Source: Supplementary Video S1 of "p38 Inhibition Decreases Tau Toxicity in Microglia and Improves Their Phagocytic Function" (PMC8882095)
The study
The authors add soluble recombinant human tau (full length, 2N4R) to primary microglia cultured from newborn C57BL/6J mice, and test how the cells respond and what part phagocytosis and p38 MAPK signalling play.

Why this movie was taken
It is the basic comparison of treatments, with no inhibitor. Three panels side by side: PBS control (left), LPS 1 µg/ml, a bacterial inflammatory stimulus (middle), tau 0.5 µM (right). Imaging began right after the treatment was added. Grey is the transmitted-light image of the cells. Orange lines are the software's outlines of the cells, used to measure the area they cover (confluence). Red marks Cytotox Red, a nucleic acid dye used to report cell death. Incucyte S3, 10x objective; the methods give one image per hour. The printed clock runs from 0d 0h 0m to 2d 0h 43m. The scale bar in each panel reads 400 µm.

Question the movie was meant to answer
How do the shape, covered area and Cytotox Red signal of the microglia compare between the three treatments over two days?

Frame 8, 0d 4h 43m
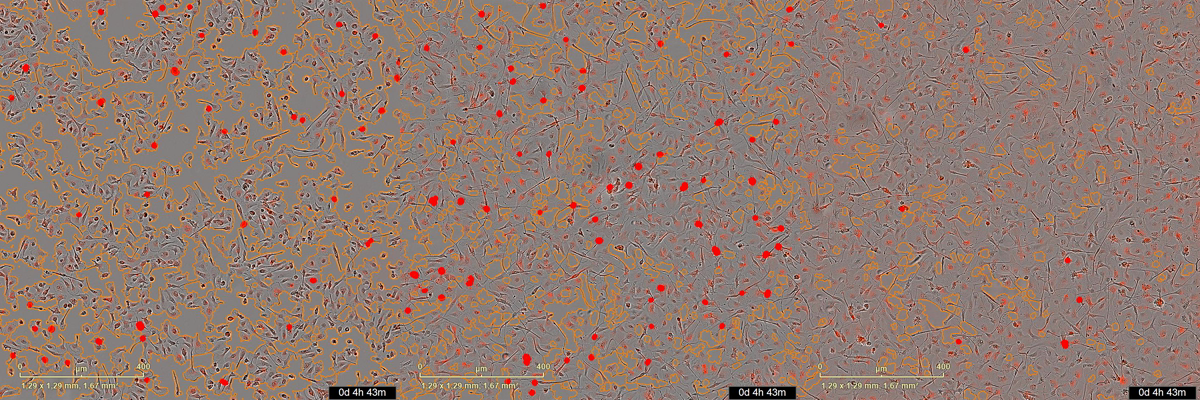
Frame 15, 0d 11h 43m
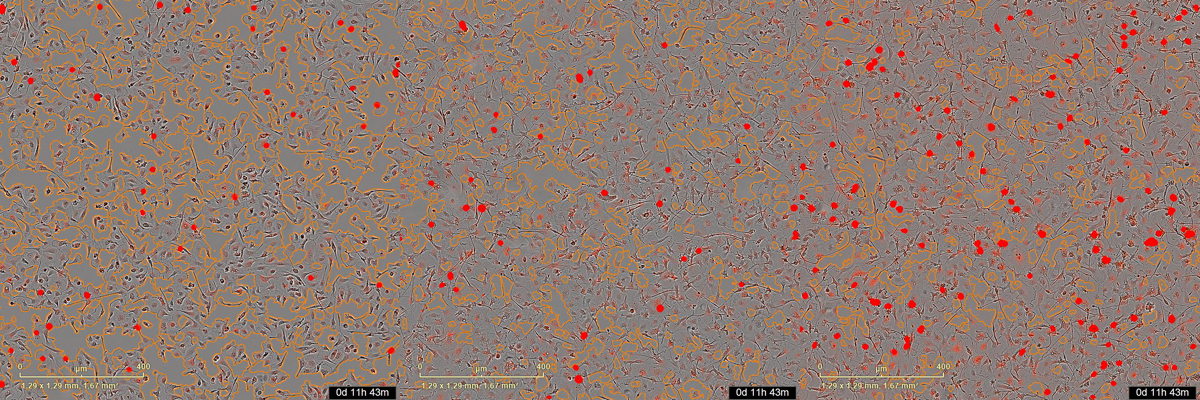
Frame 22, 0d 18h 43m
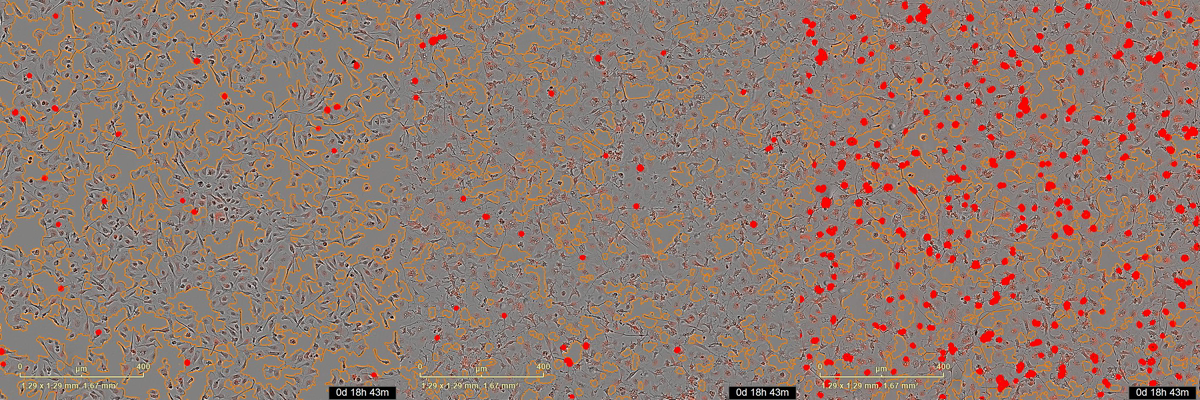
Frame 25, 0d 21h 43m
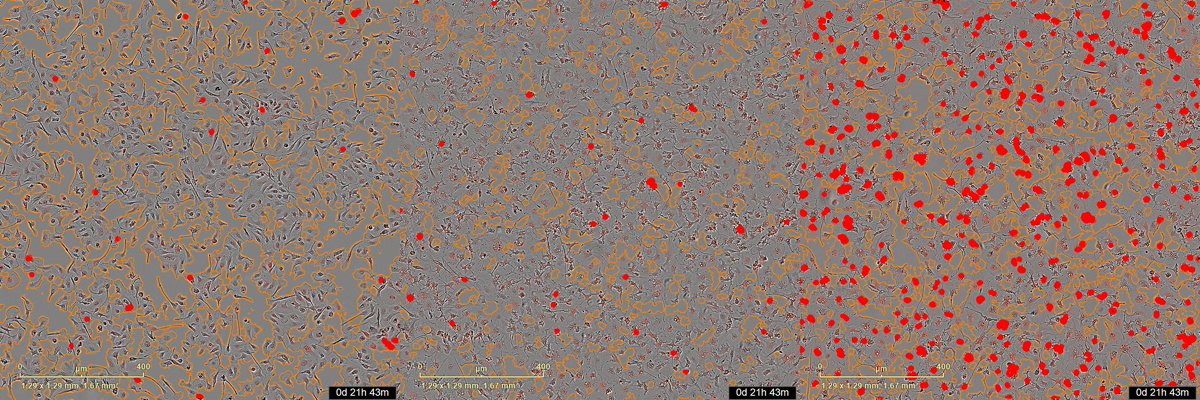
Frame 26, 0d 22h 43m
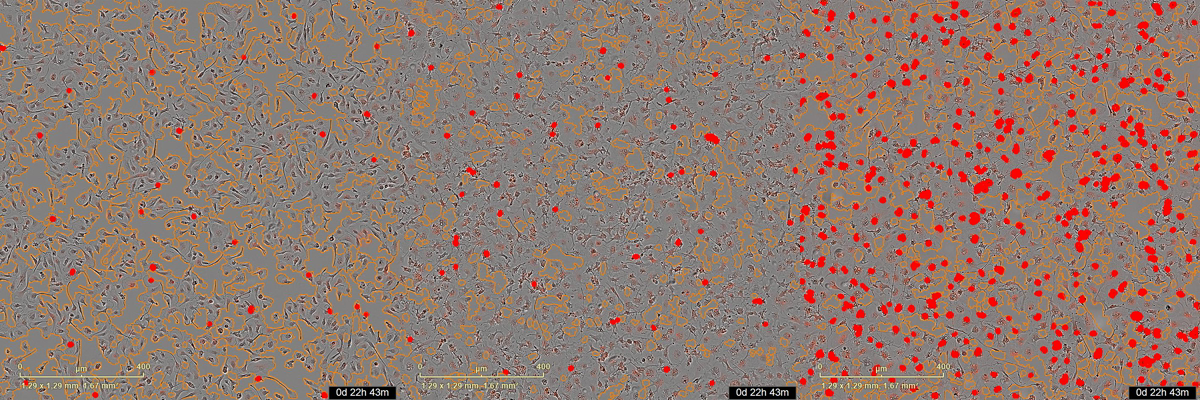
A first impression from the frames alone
Tau-associated death has a delay of about 7 h, then a nearly constant rate, then an early stop that leaves a surviving fraction. Seen: by the notes' counts, compact Cytotox Red spots stay near ten until about 7 h. They reach about 60 at 9 h 43 min, 100 at 11 h 43 min, 200 at 18 h 43 min, 260 at 21 h 43 min and 290 at 22 h 43 min, then level off. That is roughly 14 to 20 new spots per hour with no clear acceleration. New spots are scattered, and intact motile cells remain to the end. Inference: a roughly constant flux that stops while living cells remain fits neither a self-propagating death wave nor simple decay of one uniform population. Possible causes are a sensitive subpopulation with a threshold, consumption or clearance of tau, or adaptation of survivors. The plateau could also be a balance of death and removal, or be partly produced by clumping.

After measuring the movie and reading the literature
Tau-treated microglia: a death count that levels off
In microglia given tau, a death-dye count stays low for about 7 hours, climbs steadily and levels off at about 24 hours, a curve the paper already plots; but the counted spots are software masks over whole, attached, vacuole-filled cells that look dim red hours earlier, so the delay, rate and stop cannot be read directly as timings of death.

What could not be tested comes first. The movie shows software masks, not raw dye, and no second viability marker, so whether a masked cell is dead is not decided here. A motion test did not discriminate.

The time course the reader described is there. In the tau field, red objects number 7 at 4h43, 61 at 9h43, 223 at 18h43 and 317 at 22h43, then 284-328, while PBS and LPS decline. A lag-line-flat fit gives onset 7.0 h, 19.7 per hour and a break at 24.3 h, somewhat better than a logistic; by red area the logistic wins. Of two other tau + vehicle panels, both show the lag but neither a straight rise followed by a stop: one is sigmoid, the other still climbing at 24 h. A single population with varied delays could produce all three, so the curve does not demand a sensitive subgroup.

The stop is a stop of the count. Red area grows by a third afterwards, unlabelled cells thin out by a rough measure, and the paper's confluence keeps falling to 48 h. Merging of objects hides only about 7%.

The larger caution is what an object is. Supplementary Fig. S1 shows that the solid red is the Cytotox mask, and that the dye beneath fills vacuolated, attached cell bodies; Fig. 1C looks the same. In all three tau + vehicle panels many cells turn dim red two to four hours before bright objects appear; in S1, 183 dim against 10 bright at 5h43. LPS cells turn dim too but do not progress. I infer that the lag partly reflects gradual accumulation crossing a threshold. Real damage remains likely: the paper's DAPI flow at 6 h shows about 63% positive with tau against 34%, which also disagrees with a 7 h delay in the live count.

Early masking of dye by tau is possible, since bright objects are nearly missing from 5 of 5 tau panels at frame 2, but the paper's own curves start level, neurons with tau show no such loss, and tau+SB climbs early, so I lowered it.

The paper plots this curve with n=4 and states that cytotoxicity did not increase significantly from 24 to 48 h. Fractional killing is well known elsewhere (PMC4461398). The finding is real as a count, already reported, and weaker as a statement on death. The useful next step is raw dye intensity per tracked cell with a nuclear and a second viability marker, then re-dosing at 24 h.

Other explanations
1. Delayed, partial true death: masked cells really are dead and the curve is a spread of death times. About 35% as the whole explanation. FOR: confluence loss, DAPI flow, CytoD keeping tau wells near their CytoD control (Fig. 2I). AGAINST: cytoplasmic dye in attached cells; DAPI excess at 6 h when the live count shows none. A single population with broad delays gives the same curve, so the reader's exclusion of a uniform population does not hold.

2. Tau, or haze from it, masks dye early. About 25% as a contribution. FOR: 5 of 5 tau panels nearly empty of bright objects at frame 2; 2-fold red background. AGAINST: the paper's curves start at similar levels (Figs 1F, 2I, 5E); neurons with tau start level with PBS and rise without a lag (Supplementary Fig. S2); tau+SB has 13-14 objects by frames 3-4 and climbs early; frame-1 objects did not reappear in place (weak test).

3. Sensitive subpopulation or threshold, resistant survivors. About 15%. FOR: unlabelled cells remain. AGAINST: they keep declining; no marker.

4. Tau depletion. About 15%. FOR: red background fades slowly. AGAINST: source of that red unknown; intracellular tau-Cy5 still rises to 24 h (Fig. 2C).

5. Clumping alone. About 5%: splitting adds about 7%.
6. Focus or splicing. Under 5%: neighbours on the same clock and the n=4 mean exclude it.
Not mutually exclusive with one another or with the best explanation.

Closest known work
PMC8882095 (source, opened): same curve and plateau. What is left over is only the reading that the object mask covers whole vacuolated cells and that dim staining precedes it.
PMC4461398 (opened, passages): TRAIL kills a fraction of a clonal population through a caspase threshold; survivors re-challenged show the same fractional killing. Same: partial death in a uniform culture. Differs: tumour cells, death ligand, single-cell reporter.
PMC10319744 (abstract opening only): 2N4R tau makes microglia phagocytose neurons; not microglial death kinetics.
PMC13053939 (abstract opening only): tau uptake and digestion in human iPSC microglia.
PMC6113202 (abstract opening only): a DNA-binding protein displaces an intercalating dye; distant precedent for rival 2.
No paper on dye uptake by living microglia was searched for specifically; that gap remains.

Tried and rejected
My first version called the red spots dead cells and named delayed true death as best explanation; opening Supplementary Fig. S1 changed that. Births and losses by nearest-neighbour linking: unusable. Motion of masked objects as a test of life: median 13-20 um per frame in tau against 6-29 in panels without tau, phase registration correlation only 0.09-0.3 in most non-CytoD panels, so no conclusion. Reappearance of frame-1 objects: control matches (S4 PBS 69% against 8% chance at next frame), tau panels show none above chance but with 4-31 objects and implausible drift in S3. S2 background for extracellular tau: flat, uninformative. Brightness is display-scaled and partly hidden under opaque masks, so a check gives order, not amounts. Checks failed and were rerun.

